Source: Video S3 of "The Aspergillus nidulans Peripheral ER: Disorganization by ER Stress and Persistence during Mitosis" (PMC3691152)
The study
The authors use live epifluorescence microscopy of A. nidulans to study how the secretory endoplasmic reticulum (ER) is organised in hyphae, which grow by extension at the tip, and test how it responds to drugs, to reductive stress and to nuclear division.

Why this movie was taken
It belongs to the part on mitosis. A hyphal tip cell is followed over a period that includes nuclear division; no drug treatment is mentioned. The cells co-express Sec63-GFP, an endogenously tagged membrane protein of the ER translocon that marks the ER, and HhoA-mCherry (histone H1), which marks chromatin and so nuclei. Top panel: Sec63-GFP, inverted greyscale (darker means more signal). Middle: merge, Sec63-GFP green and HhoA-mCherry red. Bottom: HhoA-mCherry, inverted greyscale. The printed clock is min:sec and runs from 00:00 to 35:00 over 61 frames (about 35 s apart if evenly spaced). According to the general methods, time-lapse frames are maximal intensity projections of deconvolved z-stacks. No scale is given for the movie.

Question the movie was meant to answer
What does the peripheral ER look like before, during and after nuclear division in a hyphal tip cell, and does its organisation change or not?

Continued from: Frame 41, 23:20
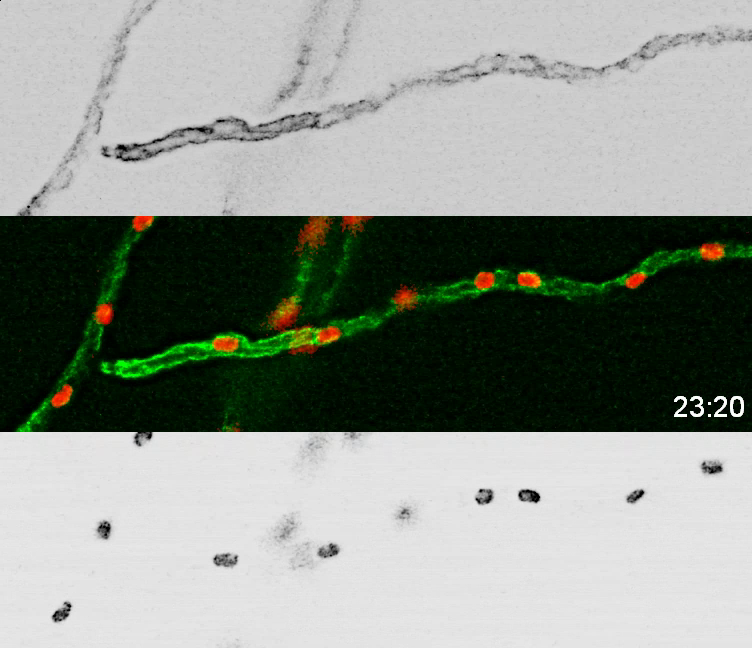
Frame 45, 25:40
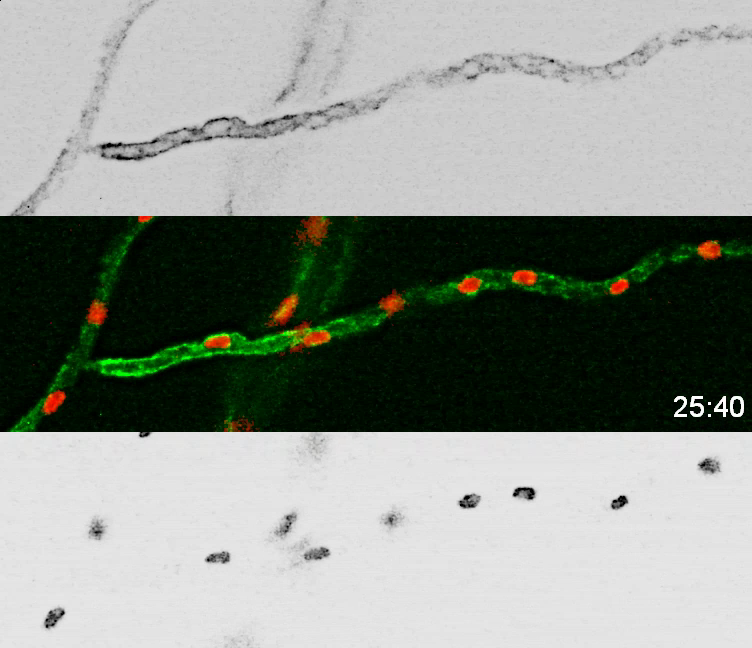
The nuclei, still in interphase, drift mostly forward while the growing apex meets the line of the unbranched hypha. In the long hypha the second, third and fourth nuclei and the one at the rear bend all advance, the last reversing its earlier retreat, whereas the fifth and rearmost barely shift. The shared direction fits some bulk flow, but unequal steps still suit additional microtubule pulling. The fifth nucleus's HhoA-mCherry becomes a crescent by 25:05, probably chromatin displaced around a nucleolus.

The apical ER loses its hook and keeps advancing until 25:05; by 25:40 the sharp, two-stranded end looks blunt and set back, with only faint Sec63-GFP ahead of it, so this is probably fading or refilling of the apical ER rather than an arrest of growth. Meanwhile the whole visible length of the unbranched hypha shifts sideways, in the direction of the advancing apex, by a third to a half of a hyphal width, and its middle nucleus shifts with it and blurs. The long hypha's bends stay put, so the field as a whole does not drift. That hypha may therefore be pushed or lifted by the apex, although its own drift is possible.

Sec63-GFP keeps the flank strands and cross-links. An arch of ER bows around the front nucleus, and another loop surrounds the fourth; these follow the cell outline as well as the nuclei, so envelope and peripheral ER cannot be told apart there. The two-sided network persists about eleven minutes after division.

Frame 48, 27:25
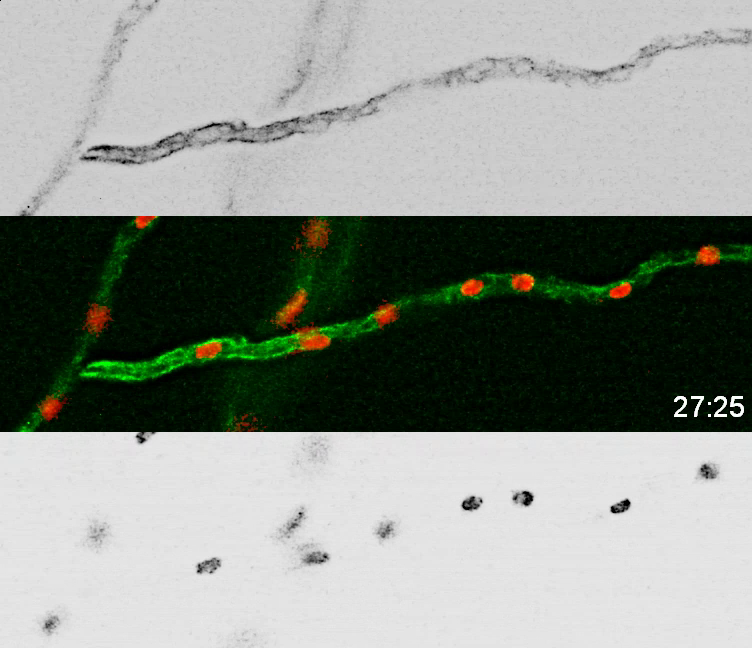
The tip cell, still in interphase, extends its apical ER up to the unbranched hypha. The sharp end reaches it by about 26:15–26:50 and then nearly stalls, perhaps because that hypha obstructs the apex, although growth may simply be uneven. The lower nucleus of the unbranched hypha now blurs like the middle one, while most long-hypha nuclei stay sharp. This supports local lifting or pushing over whole-field focus loss, but does not prove contact.

The front nucleus pauses, then moves forward after 26:15. Its Sec63-GFP arch stays at the bend, leaving the nucleus at the arch's leading end, so this arch is largely peripheral ER following the hyphal outline, not an envelope travelling with the nucleus. The third nucleus also steps forward while the second barely moves, again fitting individual pulling.

Apical ER narrows to a dotted point, then resolves into two prongs. Toward the rear, it smooths into longer strands. Nearly thirteen minutes after anaphase, this remains ordinary remodelling within a stable two-sided network.

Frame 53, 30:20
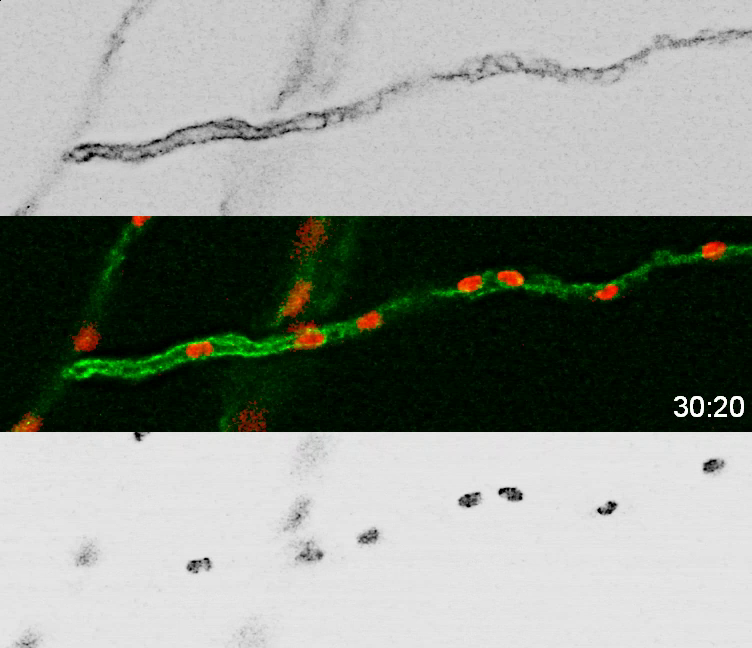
The tip cell, still in interphase, extends its apex into or across the line of the unbranched hypha. The apical ER resumes its advance, covering about one hyphal width at close to its earlier average pace. Its sharp end seems to halt at 29:10–29:45, but faint Sec63-GFP already lies ahead of it and the end is sharp there again by 30:20, so the earlier stall was temporary. The unbranched hypha is displaced slightly in the same direction while the long hypha's bends stay put, which fits pushing, although the apex could be sliding past it. Its middle nucleus also travels down its tube.

The third nucleus hardly moves, then steps forward in the last 35 s. The fifth approaches the fourth, while the rearmost moves slightly away from the tip; such unequal steps again favour individual microtubule pulling over bulk flow. HhoA-mCherry is notched in the front nucleus, probably around a nucleolus, with no renewed condensation.

Sec63-GFP at the apex changes from two prongs to a compact knot, behind which the flank strands persist. Loops beside the third to fifth nuclei become clearer, through tubule remodelling or focus. Nearly sixteen minutes after anaphase, the peripheral ER still keeps its pre-mitotic plan.

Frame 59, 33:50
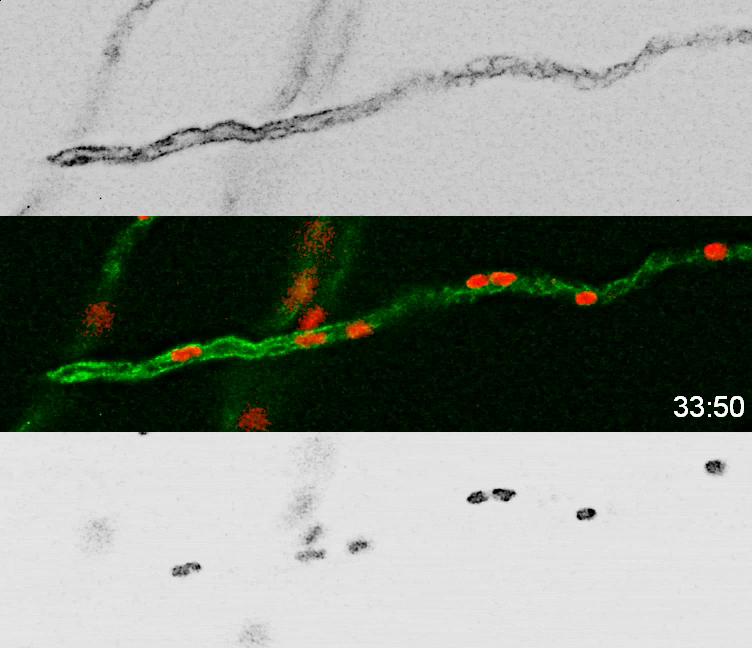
The tip cell remains in interphase and keeps growing, with its apical ER advancing steadily, though at little more than half its earlier average pace, into the line of the unbranched hypha or just past it. The apex stays sharp where that hypha is blurred, so it is probably crossing at another depth, and lasting obstruction now looks less likely. The front nucleus follows by a similar distance, so it again keeps station.

The fourth and fifth nuclei, the non-sisters that met after mitosis, close to near contact, then hold as two separate bodies. The rear-bend nucleus moves forward and levels out, while the rearmost barely shifts. The unbranched hypha's middle nucleus backs up its tube as the lower one leaves the opposite way, so shared flow there is unlikely. HhoA-mCherry shows no renewed condensation.

The Sec63-GFP knot at the apex opens into paired strands meeting at a point, and the rear mesh is locally remade. About nineteen minutes after anaphase, the peripheral ER still matches its pre-mitotic layout.

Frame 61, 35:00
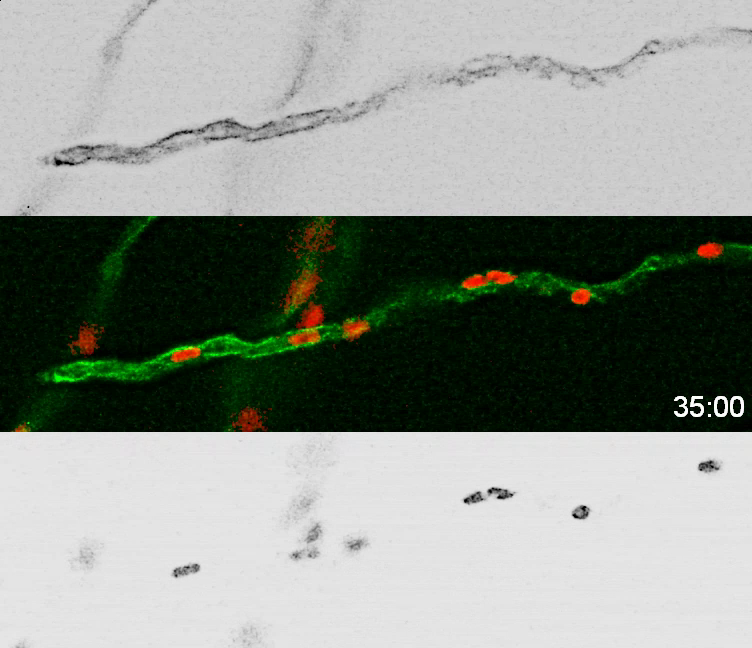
The tip cell ends the movie in interphase, still growing slowly. Faint Sec63-GFP reaches slightly beyond the earlier apical limit, and a bright patch forms just behind it, probably ER gathering locally rather than a lasting cap. The front nucleus stays put while the rear-bend and rearmost nuclei step forward slightly. The two touching non-sisters remain separate bodies. HhoA-mCherry surrounds a paler centre in the rear-bend nucleus and splits into two lobes in the dim second one, probably around nucleoli, without compaction. In the unbranched hypha, the middle nucleus reverses down its tube as another edges in from below, so opposing movements again favour motors over flow.

Around the rear bend, the peripheral ER changes from mesh to smoother strands, partly perhaps through focus. About twenty minutes after anaphase, it keeps its flank strands and cross-links, as it did before and during division. In these hyphae, nuclear division therefore proceeds without visible collapse of the peripheral ER, although fine or brief changes could escape detection.

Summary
In these hyphae, a peripheral ER of strands and cross-links lies under the surface while several nuclei share the cytoplasm. From 00:00 to about 08:45 the nuclei were in interphase, moving with mottled HhoA-mCherry, while fine Sec63-GFP connections were remade within minutes. In the unbranched hypha, chromatin condensed from about 09:20 and separated by 11:40. The long hypha's three nuclei compacted together by 12:15 and divided at 14:00–14:35, the front two together and the third about 35 s later. Segregation was largely complete by 15:45, probably through spindle elongation. From about 16:20 daughters moved unequally and sometimes in opposite directions, probably pulled by motors along microtubules, and HhoA-mCherry suggested decondensation. By 18:40 they appeared to be in interphase, and no second division followed by 35:00. The long hypha's apex advanced throughout at about 0.4 hyphal widths per minute, no slower during mitosis than just before it, paused briefly near the unbranched hypha around 26:15–27:25, and slowed only in the last few minutes. Its nuclei moved with it before division. Sec63-GFP was about twice as strong behind the apex as farther back before, during and after division. That ER probably supports secretion for growth, although secretion itself was not imaged.

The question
The peripheral ER keeps its overall organisation through nuclear division: flank strands joined by cross-links appear before (00:00–08:10), during (11:40, 14:00–14:35) and after it (16:55–35:00). Sec63-GFP neither collapses around chromatin nor visibly fragments; in the long hypha its level beside dividing chromatin was never clearly above that elsewhere. The ER between separating sisters thinned and dimmed in the unbranched hypha around 12:15–12:50, but the same stretch was about as dim before division, so this need not be mitotic. Fine links changed at all stages. The movie answers clearly for gross organisation, but only partly for detail: nuclei appear as Sec63-poor gaps without a clearly separate envelope, depth is projected, focus drifts, brief changes could fall between frames, and only two hyphae divided in view.

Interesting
1. The long hypha's three nuclei condensed and divided within about a minute of one another, two to three minutes after the unbranched hypha. A mitotic signal is probably shared through each cytoplasm. The third nucleus lagged by about one frame, which hints at spread from the tip, but one late nucleus is weak evidence. Test: record many tip cells at faster intervals with a cyclin B or spindle marker, and perturb cytoplasmic mixing.

2. Non-sister daughters met at 16:20–16:55, separated, and touched again near the end, apparently without fusing. Renewed microtubule pulling may mix lineages while the envelopes keep nuclei distinct. Contact is likely, though projection could mimic it; passing or rebound is unresolved. Test: photoconvert single nuclei, add an envelope marker, and compare dynein mutants.

3. The apex kept its pace through mitosis, so secretion for growth probably continues then, although microtubules are thought to be reorganised at that time. Advance of the ER end is sure; equating it with wall growth is less so, because the tube may also rise into focus. Test: measure a plasma-membrane or wall marker in 3D alongside secretory vesicles and tubulin.

